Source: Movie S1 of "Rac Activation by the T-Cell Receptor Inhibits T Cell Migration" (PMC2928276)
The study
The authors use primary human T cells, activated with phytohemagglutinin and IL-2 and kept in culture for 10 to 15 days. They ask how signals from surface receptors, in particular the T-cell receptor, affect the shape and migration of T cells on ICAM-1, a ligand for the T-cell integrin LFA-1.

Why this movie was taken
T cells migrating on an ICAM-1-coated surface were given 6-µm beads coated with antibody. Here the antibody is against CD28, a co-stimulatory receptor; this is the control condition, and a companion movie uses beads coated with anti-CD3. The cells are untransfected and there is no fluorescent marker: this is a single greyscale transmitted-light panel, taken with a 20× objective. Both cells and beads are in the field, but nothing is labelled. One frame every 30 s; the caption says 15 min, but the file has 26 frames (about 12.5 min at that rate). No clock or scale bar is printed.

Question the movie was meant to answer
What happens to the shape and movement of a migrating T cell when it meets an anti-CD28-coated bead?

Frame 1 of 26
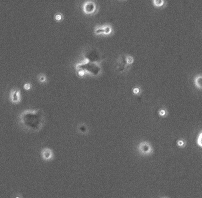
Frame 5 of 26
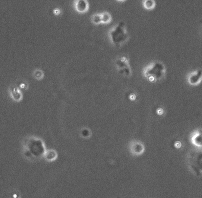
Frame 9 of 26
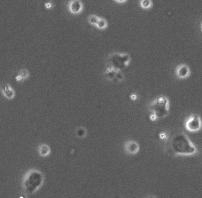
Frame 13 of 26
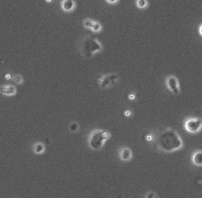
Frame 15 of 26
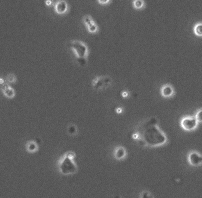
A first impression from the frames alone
The cell loaded with an anti-CD28 bead is the fastest crawler, and its speed is unusually steady. Comparing approximate cell centres frame by frame, the carrier moves about the same distance in nearly every 30 s step, roughly 30 µm/min with the bead as ruler. It keeps this up through its turns and cell contacts. The bead-free partner and the broad left cell cover only about half that distance per step, and the broad cell with a bead at its front covers about half or less. A towed load should slow a cell or do nothing. CD28 is known to signal to PI3K, Vav and the actin machinery, so a durable CD28 contact at the rear could stabilise polarity and raise speed. Alternatively, a naturally fast cell meets and keeps more beads. The control may therefore not be neutral, though this is one cell.

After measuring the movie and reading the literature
Bead-carrying T cell is probably just fast
One T cell carrying an anti-CD28 bead crawls about twice as fast as the three neighbours measured, but it already held the bead in the first frame, so nothing shows that the bead caused the speed, and the paper's group averages show no speed-up from CD28.

The decisive test cannot be run: no movie of this paper shows a cell before and after picking up an anti-CD28 bead, or a cell carrying an isotype or bare bead. What can be tested is whether the carrier is really fast and steady, and whether such speed needs CD28.

Seen: one T cell crossing the field with a bead is faster than 3 of 3 tracked neighbours. With drift removed it moves 18.2±2.4 px per frame, against 8.8 for its bead-free partner, 9.9 for the broad left cell and 5.9 for the right cell. The bead itself gives 17.5 px, so outline judgement is not the reason. At 30 s per frame this is 27-34 µm/min. The clock is insecure: Fig 1C panels labelled every 30 s are every second movie frame. Ratios survive; absolute speeds may not.

Steadiness is weaker. The step spread in pixels differs from no neighbour; relative to its mean the carrier is clearly steadier than the partner only, marginally than the right cell, and not than the left cell.

Untested: cause. The bead is on the cell in frame 1 and stays until it leaves, so there is no baseline, and there is one carrier. Being fastest of four is a 1 in 4 event by chance. The right cell, touching beads, is the slowest, and slower in contact than out of it. One bead-free IgG-treated cell in Movie S3 travels at about 34 µm/min by a scale I inferred from Fig 2E, so comparable speed does not need a CD28 bead.

The source paper follows this same cell in Fig 1C, gives a mean of 10 µm/min for CD28-bead cells and says migration was unaffected. CD28 pre-treatment resembles IgG in speed, transmigration and tracks. The authors cite an earlier report that CD28 cross-linking increases migration and did not see it. A fair residual criticism is that Fig 1B has no neutral bead.

Against my reading: the carrier is about three times the authors' mean and above the fastest cell mean in a similar assay (12.7 µm/min), though that study saw instantaneous values above 40; the S2 cell is slower (11-15 µm/min); the partner stepped slightly further around its brief bead touch (10.2 versus 8.8 px); S3 is one cell for 81 s; and on the figure's clock the carrier would outrun it.

T cells elsewhere show lasting speed differences, and amoebae are only modestly slowed by large beads. I conclude that a naturally fast cell happened to carry a bead (about 80%, judgement). A CD28 boost is unlikely but not excluded.

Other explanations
1. Retained CD28 contact raises speed and stabilises polarity: about 7%. For: carrier fastest of 4; the authors cite an earlier report of increased migration on CD28 cross-linking. Against: no baseline; group means unchanged; fast bead-free S3 cell. The bead lies at side or rear, on a rear stalk in frame 16; CD28 signalling was not measured.
2. Selection: fast cells meet more beads: about 10%, overlapping with the best reading. For: the carrier touches a second bead in frames 9-10. Against: it did not keep that one; the first pick-up was not filmed.
3. Drift or tracking artefact: <3% for the ranking. Drift about 1.5 px/frame against an 18 px step; the bead, a compact landmark, gives the same speed.
4. Frame-interval error: real doubt for µm/min (caption versus figure), but scales all cells alike and cannot make the ranking.
5. "A load should slow the cell": weak expectation; Dictyostelium is only moderately slower with 20 µm beads.

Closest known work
Nearest: PMC2928276 (source, opened): same cell and experiment; population averages show no CD28 effect. Left as new: only this one cell's speed relative to three neighbours.
PMC3428288 (opened passages): activated human T cells on ICAM-1; cell means 1.5-12.7 µm/min, instantaneous 0.5 to >40, stop-and-go. Same substrate and wide range; no beads; our carrier is steadier and, at 30 s/frame, faster than their fastest cell mean.
PMC7237209 (opened passages): T cells in zebrafish show lasting cell-to-cell speed variability, speed coupled to persistence; in vivo, no beads.
PMC3871694 (opened passages): the CD28 antagonist FR104 raised effector T-cell velocity; opposite direction, and with cognate APCs.
PMC6364505 (opened passages): Dictyostelium, about 4 µm/min for carried 20 µm beads versus 5.5 for unladen cells; same act of carrying, different organism.
The report of CD28 raising migration (source ref 20) was not opened.

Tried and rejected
Automatic local-centroid tracking was pulled to bright rims but gave the same carrier mean. Template tracking failed for beads once cells touched them, so drift used round immobile objects only. Within-cell test on the partner touching a bead (frames 21-24): steps 5-12 px before, 4-16 px during/after, mean slightly higher after (about 10.2 versus 8.8), too noisy and bead not retained. Figure panels matched by eye because figure files were not in the sandbox. Literature searches gave no single-cell test of CD28-bead carriage.

